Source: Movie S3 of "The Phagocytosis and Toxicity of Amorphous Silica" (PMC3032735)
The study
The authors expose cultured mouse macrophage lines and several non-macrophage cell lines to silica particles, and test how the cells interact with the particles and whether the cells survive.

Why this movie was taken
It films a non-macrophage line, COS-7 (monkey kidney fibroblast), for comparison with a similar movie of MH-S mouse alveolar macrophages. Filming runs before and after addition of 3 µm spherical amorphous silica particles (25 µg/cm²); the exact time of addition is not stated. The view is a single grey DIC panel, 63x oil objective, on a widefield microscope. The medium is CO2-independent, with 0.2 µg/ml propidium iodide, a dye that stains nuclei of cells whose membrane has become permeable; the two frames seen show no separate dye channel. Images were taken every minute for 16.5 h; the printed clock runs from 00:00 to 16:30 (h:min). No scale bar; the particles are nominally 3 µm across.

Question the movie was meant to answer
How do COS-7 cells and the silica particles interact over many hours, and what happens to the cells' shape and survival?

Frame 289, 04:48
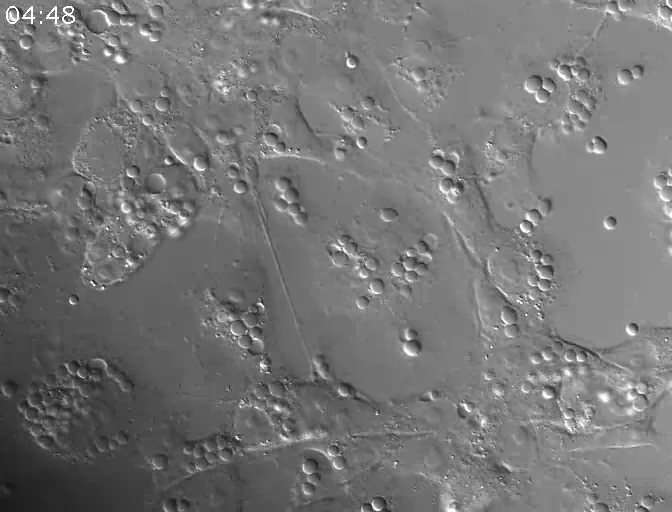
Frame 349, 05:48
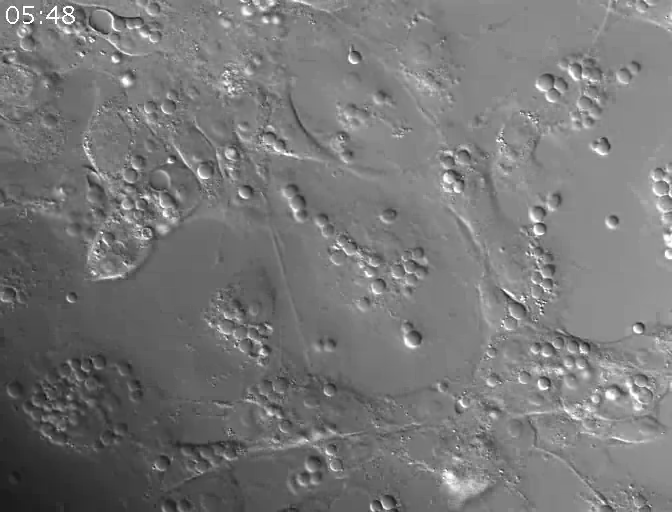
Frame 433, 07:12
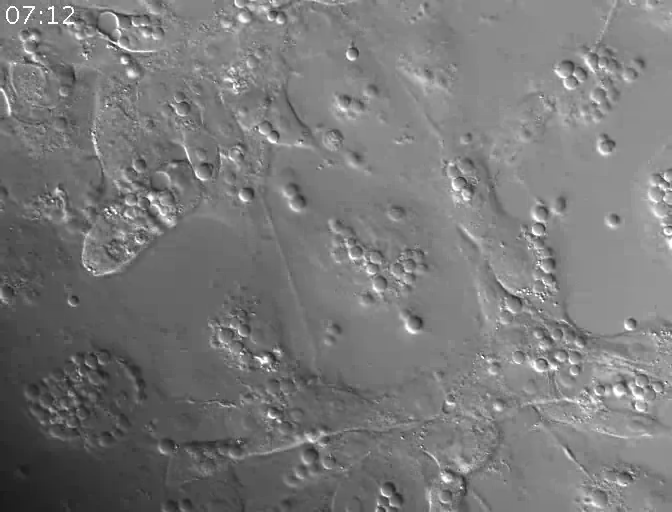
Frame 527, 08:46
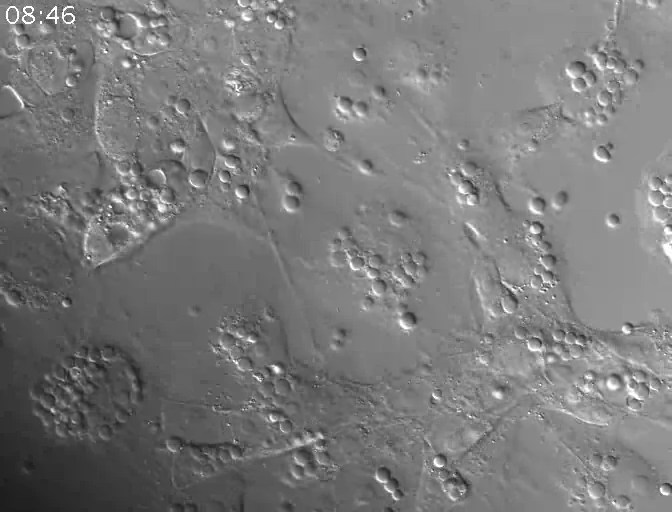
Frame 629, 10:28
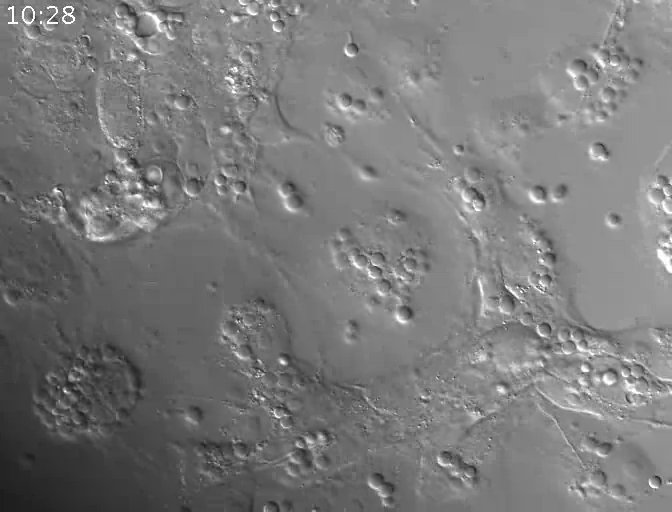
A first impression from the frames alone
A sphere resting just outside a cell is contacted by the cell edge, displaced, and then can no longer be seen. Seen: this sphere sits almost still off the edge, with a small step at 04:08-04:30. The cell margin forms a taut arc touching it, with a fine link at about 08:46. At about 09:54 it lies on the edge, shifted about one diameter along it and with lower contrast. By 10:22 there is no sphere at that spot, while another isolated sphere in the same open area stays put and visible. Inference: the cell may have captured it at the edge. Lamellipodial pickup, macropinocytic uptake and transport onto the dorsal surface are all possible, as is detachment. Unlike most of the silica, which landed on cells, this sphere would have been taken from the substrate, so it is one of the best single events here for testing active acquisition by a non-macrophage.

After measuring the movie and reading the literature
Fibroblast edge holds, then draws in, silica sphere
One COS-7 cell edge touched a silica sphere lying beside it, drew it in by about one sphere width, held it at the rim for about five hours, then moved it further inward while its image faded; whether the sphere ended up inside or on top of the cell was not testable.

Internalisation and mechanism could not be tested: the movie is unlabelled DIC. What follows concerns one sphere at one COS-7 margin.

The margin takes hold of a silica sphere that had lain almost still beside it for about four hours. A faint lamella reaches the sphere at about 04:06-04:12, and by 04:24 it has been drawn about 13 px toward the cell, a little over one diameter, while an isolated sphere in the same clearing does not move. The first reader noted this only as a small step, yet it is the clearest part of the event.

For the next five hours the sphere sits on the rim, not outside it. At 09:30 it begins a second inward run, 17.5 px in 22 min, about 0.2 um/min if it is 3 um wide. From 09:48 its contrast falls by half within ten minutes, and no sharp sphere remains in the 10:00 keyframe. The reference sphere stays fixed and sharp, so drift and focus are excluded. Compression may stretch the fade but cannot create the loss.

A weaker relief then carries on along the same path to the right border by about 11:00. Granules already lay there, so I ran the same tracker from 44 earlier starting points in that strip; none matched it over an hour, although those starts overlap in time. This favours inward carriage over detachment. It does not prove the relief is the sphere, which never regains a clear outline before the frame ends. A neighbour sphere at the same margin dimmed on crossing and recovered in the cell area; at least two other cell-associated spheres dim nearly in place, so dimming alone is not evidence of uptake.

In the MH-S movie, one free sphere is also contacted and displaced by a cell edge, and stays visible, so edge capture is not special to COS-7.

The paper reports 79% internalisation for COS-7 at 16 h, and shows single-particle uptake only for macrophages, over minutes. The nearest known work, PMC10937934, already describes non-professional cells collecting particles from the dish by lamellipodia and moving them inward; PMC5691206 and PMC5299216 cover substrate clearing and bead transport from the edge. What remains new is a roughly five-hour stall between binding and inward transport, in one sphere; the neighbour took about 1-2 h. Fluorescent silica with an outside-only quencher, a membrane label and counted dwell times would test it.

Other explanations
(a) Inward carriage on the dorsal surface without uptake: not excluded, about 30% (a part of the 90% above). (b) Detachment into the medium: about 8%. For: no clear sphere afterwards; some spheres in this movie jump within one sampled interval. Against: smooth inward motion while fading, and the continuing relief. A coincidental rearrangement of granules or a cell fold could make that relief, so this is not closed. (c) Drift or global focus: rejected, reference fixed and equally sharp. (d) Codec: cannot create the loss (present in keyframe 571, absent in 601) but may lengthen it. (e) Pushing by the edge: disfavoured, the first movement is toward the cell. (f) Dissolution: under 1%; the reference sphere persists to at least 16:00.

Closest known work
Nearest: PMC10937934 (opened, passages): cells find diamond particles on the dish with protrusions, take them up by lamellipodia and transport them inward. Same: edge capture of a substrate particle by a non-professional cell, then inward transport. Differs: diamond, labelled actin, many cells. What is left as new is only the timing of one bare silica sphere on a COS-7 rim. PMC5691206 (opened, passages): leading sarcoma cells clear 1 um polystyrene or silica particles from the substrate; it quotes 4.3 min for 3 um silica internalisation. PMC5299216 (opened, passages): beads placed on a 3T3 lamellipodial edge ride inward by retrograde flow; trap-placed poly-lysine beads. PMC3791455 (abstract opening only): macrophages lift surface-bound E. coli. PMC3032735 (source, opened): COS-7 silica internalisation as an endpoint.

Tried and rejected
Drift and focus tested and rejected. Codec tested through keyframe rhythm and fast-moving spheres. Track-end list in Movie S3: 21 ends with contrast loss, of which 13 were shown in a check beside the target and one other; most were jumps or crowding. At least two other cell-associated spheres lose contrast nearly in place (near (535,226) at 10:06-10:24 and (57,298) by 10:30), so fading is not special to the target and does not by itself show uptake. First neighbour tracker jumped onto the target, replaced in a check. The relief track in a check was clipped at x=665, so nothing after about 11:00 is used. Pre-event scores in a wider window reached 19.5, overlapping the early relief; only sustained 60-min scores separate it. The literature query on hours-stalled uptake gave no match, but it was one query.

